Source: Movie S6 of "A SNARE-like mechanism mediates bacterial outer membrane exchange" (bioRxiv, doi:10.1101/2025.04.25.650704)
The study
The authors use quantitative fluorescence microscopy, single-particle tracking and cryo-electron microscopy to ask how the cell-surface receptor TraA and its partner TraB act in the exchange of outer-membrane material between neighbouring cells of this bacterium.

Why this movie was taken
It belongs to a set following single reporter particles in cell mixtures. Two strains were mixed 1:1 on a 1.5% agar surface. One expresses SS-OM-PAmCherry, a photoactivatable lipoprotein reporter targeted to the outer membrane (magenta). The other lacks native traA and expresses TraA-GFP from the pilA promoter (green). Most PAmCherry was activated with a 405-nm laser for 2 s, then both colours were imaged simultaneously. Single merged panel, recorded at 67 Hz (15 ms per frame), played at 7 frames/s, about 1/10 of real speed. No clock or scale bar is visible.

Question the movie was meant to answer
Where are the magenta reporter particles over time, and how do they move relative to the boundaries between touching cells?

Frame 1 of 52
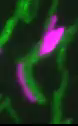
Myxococcus xanthus cells are long, flexible, Gram-negative rods that glide over surfaces and align side by side. From other work, TraA on one cell recognises a compatible TraA on its neighbour and, with its partner TraB, promotes outer-membrane exchange, probably through transient membrane fusion. Lipids and outer-membrane lipoproteins can then pass between cells, while cytoplasmic contents stay put. Here PAmCherry, tethered to the outer membrane by a lipid anchor, marks cargo from the donor strain; TraA-GFP marks the partners. The experiment asks whether reporter molecules stay within donors, pause at contacts or cross into partners.

Just after activation, the reporter is still concentrated in a few bodies. One curved donor is labelled along its length and lies flank to flank with a TraA-GFP cell, giving a long potential exchange interface. A saturated mass, perhaps several overlapping donors, abuts other TraA-GFP cells, with a dimmer rod-like extension beside it. TraA-GFP extends along its cells, with a few brighter spots that may be receptor clusters, but no strong line of receptor marks the long contact. Reporter is too dense here to follow singly, and one frame cannot show transfer. The 52 frames span only about 0.8 s, so gliding should be negligible and rapid changes should mainly reflect molecular motion or bleaching.

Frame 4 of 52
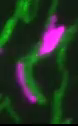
A reporter particle may have just appeared outside a donor. In the latest frame a faint spot stands on the TraA-GFP cell about half a cell width beyond the tip of the saturated mass, where nothing stood in the two preceding frames. It raises the reporter signal almost as much as the receptor signal, which fits PAmCherry better than a TraA-GFP speck, though a single sighting could still be noise. The particle could have crossed from the donor tip, where glare would hide the step, or could already have been on the partner and begun to emit.

The curved donor brightens at both ends in that same frame, most sharply as a focus at the pole farthest from the saturated mass, and the saturated donors brighten too. Such a shared jump after near-identical frames is probably a refresh of the compressed picture, so I would not read it as lipoproteins gathering at a pole. By photobleaching recovery, an outer-membrane fluorescent lipoprotein in this species diffuses at about 2.3 µm²/s [PMC3721248], enough to cover about half a micrometre in 45 ms, so a lone molecule could rearrange that far. Along the long flank contact, the reporter still stops at the donor's edge.

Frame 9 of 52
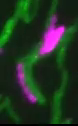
A reporter particle now appears to be moving slowly on the TraA-GFP cell beside the saturated donors. The faint spot nearly vanishes for one frame, then returns slightly farther from the donor tip and remains to the latest frame. It shifts by roughly 0.15 µm in 75 ms if the cell is about half a micrometre wide. A lipoprotein diffusing freely at the rate measured by photobleaching recovery in this species (about 2.3 µm²/s) [PMC3721248] would typically cover more than half a micrometre in that time, so this one is probably slowed or held near the contact, unless the particles here are slower in general. The crossing itself was not seen: the particle may have transferred before imaging, or may sit on an overlapping donor tip.

The curved donor dims from its brief peak as PAmCherry probably bleaches. Its polar focus weakens, while a small focus appears on the side facing its TraA-GFP neighbour and stays fixed for about 60 ms. Reporter could be pausing at that contact, but an unchanging patch may also be stale picture detail, and no particle visibly leaves the donor there.

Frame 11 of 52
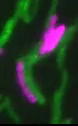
The particle on the TraA-GFP cell dims by about a quarter but stays within a few hundredths of a micrometre of its last position over these 30 ms. A lipoprotein free to diffuse would probably have moved farther, so it looks held near the contact with the saturated donors, on the membrane or inside a fusion zone too small to see. It does not return to the donor, and transfer remains unproven because its arrival was not seen.

The donors keep their reporter within their own outlines. The end of the curved donor nearest the saturated group, the rod-like extension and the saturated group all brighten together in the latest frame. No local process would lift separate cells in the same 15 ms, so this is probably a picture refresh after a near-repeated frame rather than reporter flowing along a membrane. On the curved donor, the focus facing the TraA-GFP neighbour largely disperses and no matching spot appears across the contact; its molecules, if it was more than stale detail, more likely bleached, blinked or spread within the donor than crossed.

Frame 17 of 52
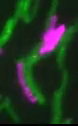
The candidate particle on the TraA-GFP cell stays near the saturated donors and brightens, moving roughly 0.1 µm farther from the donor tip within these 90 ms. It alternates between a compact spot and a short streak along the cell, neither returning to the donor nor travelling along the recipient. Its contrast against the cell is nearly as large in the reporter signal as in the receptor signal, unlike the TraA-GFP specks on cells far from any donor, so it is probably reporter seen over diffuse receptor. Free diffusion at published rates should have taken a lipoprotein several times farther, so slow diffusion or brief tethering near the contact is likelier.

The curved donor dims most in the half nearer the saturated cells, as expected from bleaching. In its other half a patch emerges short of the pole and persists for about 45 ms, perhaps a few slow lipoproteins standing out as their neighbours bleach. The rod-like extension fades as well. No neighbour gains matching reporter, and no reporter visibly crosses the long flank contact.

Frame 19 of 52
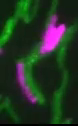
The particle leaves the spot where it had been held. Its signal persists until the last 15 ms and then vanishes there, while a weaker spot appears roughly 0.35 µm away, farther from the saturated donors, with two fainter specks along the same cell. Reporter signal falls at the old site and rises at the new one at least as much as receptor signal does, and TraA-GFP elsewhere barely changes. One lipoprotein hopping along the partner's membrane could explain this swap: at the diffusion rate measured in this species (about 2.3 µm²/s) [PMC3721248], a third of a micrometre in 15 ms is an ordinary step. The new spot is dim and less clearly reporter than the old one, so a second emitter or a TraA-GFP speck cannot be excluded, and the sudden change after a near-repeated frame means the step may have taken longer.

The curved donor, rod-like extension and saturated group brighten together in the same frame, probably a picture refresh rather than reporter returning. The patch short of the far pole fades, while reporter still stops at the flank contact.

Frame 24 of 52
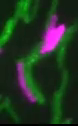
The donors hold their reporter with little net change over these 75 ms. Within the curved donor the signal evens out: the half nearer the saturated cells dims, the middle brightens slightly and the bright patches toward the far pole soften. Local diffusion of lipoproteins within the outer membrane, plus bleaching or blinking of the brightest molecules, could erase such patches without any net export. PAmCherry still ends at the flank contact, and no new spot appears on the partner as the patches fade.

On the TraA-GFP cell beside the saturated donors, the weak spot and its neighbouring specks stay in the same places. This stillness is poor evidence for anchored receptor clusters or a tethered reporter, because that part of the picture is nearly repeated from frame to frame. The strongest speck could still be a dim reporter particle, but it does not stand out from TraA-GFP clearly enough to count as one.

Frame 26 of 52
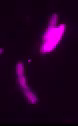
A discrete PAmCherry particle now sits outside both donor outlines, on the bend of the TraA-GFP cell between the saturated donors and the near end of the curved donor. It lies roughly two cell widths from the saturated tip and is the clearest sign so far of reporter on a partner. TraA-GFP disappears from every cell at once, which must be a switch to the reporter channel alone rather than receptor loss, so this spot cannot be a GFP cluster. With GFP gone, no reporter spot remains at the earlier sites nearer the donor. The weak specks there were either mostly TraA-GFP or a particle that has since moved on.

One particle could link the sightings: the bend lies about a quarter of a micrometre beyond the last weak spot, in line with its drift away from the saturated donors. The near-repeated frames before the switch hide when it would have moved, and a second molecule, a shed membrane vesicle or a background emitter could look similar. No crossing is seen. The curved donor is patchy again, which may come from the same switch.

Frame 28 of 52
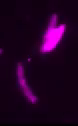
The reporter particle on the bend of the TraA-GFP cell stays put over these 30 ms, which strengthens the case for a real emitter held on a surface. It shifts by about a sixth of a cell width, roughly 0.08 µm, then holds. A lipoprotein diffusing freely at the rate measured by photobleaching recovery in this species (about 2.3 µm²/s) [PMC3721248] would typically move about half a micrometre, so the particle is probably slowed or briefly tethered, although localisation error and repeated picture detail can also make it look still. A protein or small vesicle free in liquid would probably have blurred or left within one exposure; a vesicle stuck to the surface remains possible. With TraA-GFP still absent from the picture, its slightly paler tone says nothing about receptor.

The curved donor dims mostly in the half nearer the particle, probably through bleaching, leaving a mid-cell patch that is relatively brighter. No reporter bridges the gap between either donor and the particle, so its origin remains unknown.

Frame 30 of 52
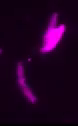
The particle on the bend of the TraA-GFP cell remains held in place, shifting by only a few hundredths of a micrometre in these 30 ms and keeping its reporter brightness. Since its first appearance it has stayed within about 0.1 µm over 60 ms. A lipoprotein diffusing freely at the published rate would probably have gone several times farther, so tethering, confinement or slower local diffusion is the better reading, though near-repeated frames make the track effectively shorter. The steady signal fits an emitter that has not yet begun to bleach or go dark. It remains alone: no second reporter spot appears on the partner, either toward the saturated donors or along the long flank contact.

On the curved donor, the mid-cell patch holds for 15 ms, then spreads out and weakens while the neighbouring stretch toward the far pole evens up. Local diffusion or blinking probably explains this, so the patch was not a stable feature. No reporter track links either donor to the particle, and no crossing is seen.

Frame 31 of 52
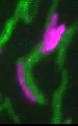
The reporter particle stays in place, and with TraA-GFP visible again it can be placed against the cells: it lies within the outline of a TraA-GFP cell, at the edge of the bend, about a cell width from the near end of the curved donor. It shifts by only about 0.03 µm in 15 ms, within likely localisation error. TraA-GFP returns in all cells at once, which is a channel or display change rather than new receptor, and the spot's presence without GFP makes PAmCherry its likeliest source.

That placement suits a lipoprotein in the partner's outer membrane, slowed or tethered near a contact. At least two TraA-GFP cells seem to meet or overlap at this bend, so the boundary could be between partners rather than with a donor. A stuck vesicle remains possible, and no crossing is seen. The weak specks that lay nearer the saturated donors before the channel switch are gone, which argues against anchored receptor clusters and fits a single particle now at the bend. At the saturated donors' tip, reporter and TraA-GFP signals overlap, so reporter near that contact cannot be assigned to either cell.

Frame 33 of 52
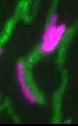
The reporter particle on the TraA-GFP cell edges inward from the bend, away from the curved donor, and dims by about a quarter. It moves roughly 0.07 µm in 30 ms, no more than its first shift at this site and well short of what a freely diffusing outer-membrane lipoprotein might cover, so slowed or tethered motion still fits better than free diffusion. The dimming could be one of a few emitters going dark or the particle shifting in depth. It stays within the TraA-GFP outline, with no track to either donor.

The donors brighten together in the latest frame, the curved donor as well as the saturated group, without changing their outlines. Separate cells gaining reporter in the same 15 ms, just after a repeated frame, points to a picture refresh rather than redistribution inside any one membrane. TraA-GFP repeats almost exactly, so it gives no information here about whether receptor clusters persist or move.

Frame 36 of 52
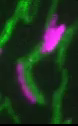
The donors lose visible reporter over these 45 ms, with no matching gain on neighbouring cells, so bleaching or blinking explains the loss better than export. In the saturated group the outer flank and then the tip weaken, and the base of the rod-like extension dims in the last 15 ms. Margins drop out of view first probably because they hold less signal, whereas the saturated core can lose molecules without looking dimmer. The curved donor also dims along the half nearer the bend.

The particle on the TraA-GFP cell shifts by only about 0.03 µm, within likely localisation error, so it remains held close to where the TraA-GFP cells meet. It loses roughly a fifth of its reporter signal and so looks paler over the unchanged TraA-GFP, as fading PAmCherry should. It neither approaches nor leaves either donor, and no crossing is seen.

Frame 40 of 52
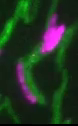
The particle at the bend starts to move. Over about 30 ms it travels roughly 0.15 µm inward across the TraA-GFP cell, away from the curved donor. In the last 15 ms its old site dims to a weak remnant, and a sharper spot with strong reporter contrast appears roughly 0.4 µm away, nearer the saturated donors but still within the TraA-GFP outline. A lipoprotein diffusing freely at the rate measured in this species (about 2.3 µm²/s) [PMC3721248] could make that step, so one particle heading back along the cell is plausible. The weak remnant may be stale picture detail, but it also allows a first emitter fading while a second lights up nearby, and the frames cannot settle which.

The saturated group and the curved donor brighten together in that same frame, so the gain is probably a picture refresh rather than blinking or redistribution in the donors. No discrete particle is seen crossing either contact.

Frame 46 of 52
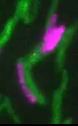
The reporter particle on the TraA-GFP cell moves toward the saturated donors in small steps. It persists for all 90 ms, so it is no passing noise peak: it holds still for about 30 ms, shifts roughly 0.1 µm toward the saturated donors in the next 15 ms, then stays nearly put and brightens at the end. Its contrast is almost as strong in the reporter signal as in the receptor signal, which fits PAmCherry over diffuse TraA-GFP better than a receptor cluster. After its larger jump it is again slower than free diffusion would predict, as if hops alternate with pauses, though near-repeated frames may exaggerate that rhythm. The remnant nearer the bend fades, as expected if the particle had left it or a first emitter had gone dark.

The donors lose PAmCherry mostly at their margins: the curved donor narrows and dims, and the rod-like extension thins beside its TraA-GFP neighbour. No neighbour gains matching reporter, so bleaching remains likelier than transfer. The particle stays separate from the donor tip, and no crossing is seen.

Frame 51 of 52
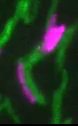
The particle on the TraA-GFP cell holds for 15 ms, then its signal nearly vanishes within one frame while the TraA-GFP around it remains. One or a few PAmCherry molecules going dark or moving away fit this better than a receptor cluster dispersing.

A frame later a similar spot appears a little over half a micrometre away, at the TraA-GFP cell's edge beside the saturated donors' tip, and stays there for 30 ms with a small reporter speck alongside. A single lipoprotein diffusing freely at the rate measured in this species (about 2.3 µm²/s) [PMC3721248] could cover that distance in 30 ms, so it may be the same particle returning beside the saturated donors; a second molecule is as hard to exclude, because this is the longest jump and the signal was almost lost in between. It may now be pausing at that contact, but it is not seen to re-enter the donor.

The curved donor's far pole fades and the rod-like extension dims after a brief shared brightening of the donors, which was probably a picture refresh; bleaching or blinking explains the decline. Reporter still stops at the flank contact.

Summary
*Myxococcus xanthus* cells exchange outer-membrane lipids and lipoproteins. From other work, TraA on neighbouring cells recognises its match and, with TraB, probably lets the membranes fuse briefly. Here donor cells kept nearly all their PAmCherry lipoprotein inside their own outlines for about 0.77 s. The unsaturated curved donor lost roughly a sixth of its signal, probably by bleaching; the repeated brightenings of all donors about every 0.11 s were picture refreshes. Meanwhile reporter spots appeared essentially one at a time on the TraA-GFP cells between the two donors. A spot stood just outside the saturated donors' tip from 45 ms, drifted about 0.2 µm by 255 ms, gave way to a weak one farther on at 270 ms, and was at the bend from 375 ms, where the reporter channel alone showed it until 435 ms. It stayed within about 0.1 µm there until 525 ms, moved inward by 555 ms, and a spot appeared nearer the donors at 585 ms and finally beside the donor tip from 720 ms. This out-and-back order suggests one particle, though two or more molecules taking turns remain possible, especially across the weak stretch at 270–360 ms and the last jump. The cells themselves did not visibly glide.

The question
The movie answers partly. Most reporter lies in the donors and stops at the long flank contact (frames 1, 17, 33, 51). Discrete reporter lies within TraA-GFP outlines: near the saturated donors (frames 4–18), at the bend (26–39), between these sites (40–47) and beside the donor tip (49–52). Frames 26–30 are the strongest evidence, because the spot shines without TraA-GFP. Elsewhere its reporter contrast is larger relative to receptor than that of TraA-GFP specks on distant cells. It pauses, then steps by 0.25–0.6 µm. Such steps are possible for an outer-membrane lipoprotein, measured at about 2.3 µm²/s in this species by photobleaching recovery [PMC3721248]. If it is one particle, its overall spread corresponds to only about 0.2–0.35 µm²/s (six steps). No crossing is resolved: donor glare hides the tip, and the line between the TraA-GFP cells that meet at the bend is unclear. The authors' caption for the likeliest match describes one particle crossing three cell–cell boundaries, which fits this order but goes beyond what these frames show. Overlapping donor membrane and a stuck vesicle remain possible. Distances assume a half-micrometre cell width.

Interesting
1. The reporter spots all lie along one stretch of TraA-GFP cell starting and ending beside the saturated donors' tip, and none stands out across the curved donor's long flank. Perhaps transfer can be reversible and only some contacts are open, though donor glare could hide spots (low confidence). Test: sparsely activate one donor, map particles against contact length in many pairs, and include TraA- or TraB-deficient controls.

2. TraA-GFP forms no obvious line or bright focus along the flank contact. In other work, TraA-GFP is uniform on isolated cells and forms foci only where both cells carry TraA [PMC6626042]. The partner here may lack enough matching TraA, the contact may be too recent, or diffuse GFP may mask a small pool (absence moderately sure, explanation low). The receptor image barely changes through the movie, so it cannot report receptor motion. Test: compare contacted and free sides in matched pairs, using native-level TraA-GFP, with and without TraB.

3. The particle alternates between pauses and jumps. It may be held briefly where cells meet, then diffuse freely, or repeated picture detail may make smooth diffusion look stop-and-go (low confidence). Test: track sparsely activated reporter in uncompressed data, compare contacts with free membrane, and use fixed cells to measure localisation error.

